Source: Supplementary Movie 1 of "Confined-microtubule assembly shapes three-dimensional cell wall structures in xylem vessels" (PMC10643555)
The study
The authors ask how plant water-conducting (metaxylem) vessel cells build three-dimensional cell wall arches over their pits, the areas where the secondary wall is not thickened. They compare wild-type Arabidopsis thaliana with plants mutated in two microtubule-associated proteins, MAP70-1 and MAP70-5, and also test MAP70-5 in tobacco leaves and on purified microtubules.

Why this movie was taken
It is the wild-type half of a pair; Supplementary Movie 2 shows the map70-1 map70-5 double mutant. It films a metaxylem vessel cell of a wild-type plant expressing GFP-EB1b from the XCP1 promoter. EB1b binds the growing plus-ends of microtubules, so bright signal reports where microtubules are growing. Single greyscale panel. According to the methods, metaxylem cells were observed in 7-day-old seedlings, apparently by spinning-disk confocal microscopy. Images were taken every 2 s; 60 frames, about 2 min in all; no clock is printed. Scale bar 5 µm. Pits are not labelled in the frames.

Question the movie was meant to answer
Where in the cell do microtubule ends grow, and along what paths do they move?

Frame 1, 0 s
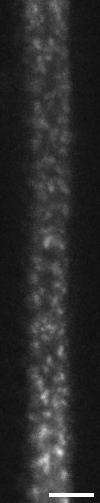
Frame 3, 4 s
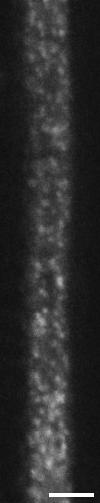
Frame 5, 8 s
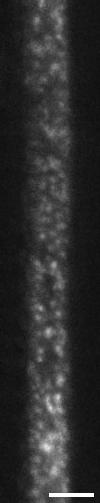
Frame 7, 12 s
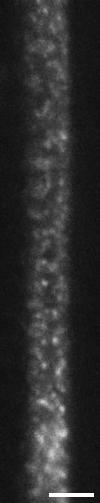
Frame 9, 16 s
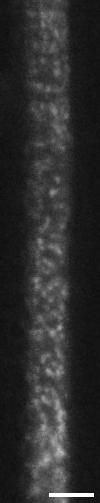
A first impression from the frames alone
Fixed transverse growth zones flare in bursts: EB1b lights a 2-3 µm row almost at once, fades, then lights the same place again. Seen: the upper-half zone sharpens near 42-44, 60-66, 84 and 114 s, and the mid-cell zone near 34, 46-50 and 72-74 s, each in nearly the same place while individual spots elsewhere last only seconds. A row appears within about one frame, too fast for one plus-end at about 9 µm per minute. The two zones do not flare together, which argues against whole-field refocusing as the only cause, although local tilt could still contribute. Inference: a stable bundle or nucleation-rich border may restart several ends together (burst nucleation, grouped rescue, or ends released after stalling). This could be how a pit border is kept while its microtubules turn over. The background predicts persistent zones but not bursts.

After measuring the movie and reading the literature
Flickering "growth zones" are the paper's wall pits
In one cell, the two fixed bright rows of growing microtubule ends are the cell-wall pits that the paper already shows, and their flicker is not clearly different from that of the rest of the cell, although one pit brightened across its whole width slightly more often than chance.

What cannot be settled comes first. The claim that several microtubule ends restart together needs faster frames, several focal planes, a nucleation marker and more cells. None exists here: there is one wild-type cell, one plane and 2 s sampling, and I did not track single comets. One test came out partly against my reading, and is given below.

In a developing metaxylem vessel, wall arches grow over pits, with microtubules along the rim. The two bright rows are real and fixed; with three further zones, 5 of 5 are among the brightest rows relative to their surroundings. Averaging the film gives small ovals, and three of them match the wild-type panel of Fig. 3f, the upper zone being its boxed pit. The paper interprets these as pit boundaries along which comets run, and calls some pit microtubules highly dynamic. So fixed zones whose microtubules turn over are already reported.

Are they bursty? In variance, variance relative to mean, and fastest one-frame rise, 0 of 5 pits exceed the 95th percentile of non-pit rows. Most named brightenings exist, but the 84 s one does not. Some are local: frames 57-59 lie mostly in the middle third. Rims start bright, so all three thirds exceed background in 22% and 13% of frames, against a control median of zero; an ordinary fluctuation can thus look like a complete row.

Against this, whole-row brightness is somewhat more frequent at pits: 12 frames against 6.7±2.7 in control sets (p 0.049), or 10 against 5.7±2.5 (p 0.067) without the final seven frames. The mid pit has four one-frame whole-row rises against 1.36 expected (p 0.03, one of five pits, uncorrected). Pooled over five pits the rises are not in excess (9 against 6.9±2.6, p 0.27). In the mutant's ten zones rises are not in excess either (3 against 4.1), and all-high frames are 21 against 13.9 (p 0.086).

Up to frame 53 the pits vary independently, as the reader said. In frames 54-60 they rise together while sharpness is lowest, so the 114 s flare may be focus.

Injected bursts were found reliably only at 15-20 units, above the rim contrast of 7-12, so weak grouped restarts remain possible, about 10%. I judge chance overlap of comets at known pit rims most likely (about 80%); this cause is inferred, not seen.

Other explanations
1. Burst nucleation, grouped rescue or release (first reader), about 10%. For: pit 268 whole-row rises (4 against 1.36, p 0.03 uncorrected) and the pooled all-thirds-high excess. Against: pooled rises 9 against 6.9±2.6 (p 0.27), no excess variance in 0 of 5 pits, pit 401 goes the other way, no clear repeat in the mutant. No nucleation or tubulin marker, so the mechanism is untested.

2. Focus or lateral motion as main cause, about 8%. For: y registration wanders about ±1.5 px; two upper pits correlate with it in absolute r of about 0.55, 0.38 and 0.21 when pits are left out of registration; common rise in frames 54-60. Against: no common signal in frames 1-53. Small local tilt cannot be tested in one plane.

3. One comet lapping the rim, about 2%. Unrolled kymographs show no repeated full lap by eye; the rings are small, so this is weak evidence.

4. Repeated frames: uniform frame differences speak against it.

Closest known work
PMC10643555 (source, passages and figures opened) is the nearest: it shows the same zones, in this cell, as pit trajectories with comets along the arc. Left as new would be only the timing of flares, which I could not establish.
PMC3578873 (passages opened): MAP65 bundles in vitro have coordinated end growth and more rescue; a possible mechanism, but no pits or EB1b flares.
PMC6349933 (passages opened): ROP-actin pathway at pit boundaries and microtubule disassembly in pits; no EB1 in the passages returned.
PMC9845754 (passages opened): ICR2/ICR5, microtubule dynamics and metaxylem pits; no EB1 bursts in the passages returned.
PMC11811878, PMC7843992 (abstracts only): protoxylem band patterning.

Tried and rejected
Burst statistics against all non-pit rows: no excess in 5 pits; skew and kurtosis high at pit 47 (83rd, 91st) but not at 165 or 268. Synchrony of thirds at three heights: small and inconsistent. Whole-row events with time-shift null and control sets: borderline, uncorrected for the many tests tried. Cross-pit synchrony (p 0.010-0.033): gone without frames 54-60. Correlation with image shift: partly circular, weaker when pits are excluded. Ring-unrolled kymographs: no lap seen. Mutant: no clear burst signature, one strip equivocal. Could not run: faster sampling, z-planes, tubulin or nucleation marker, other wild-type cells.

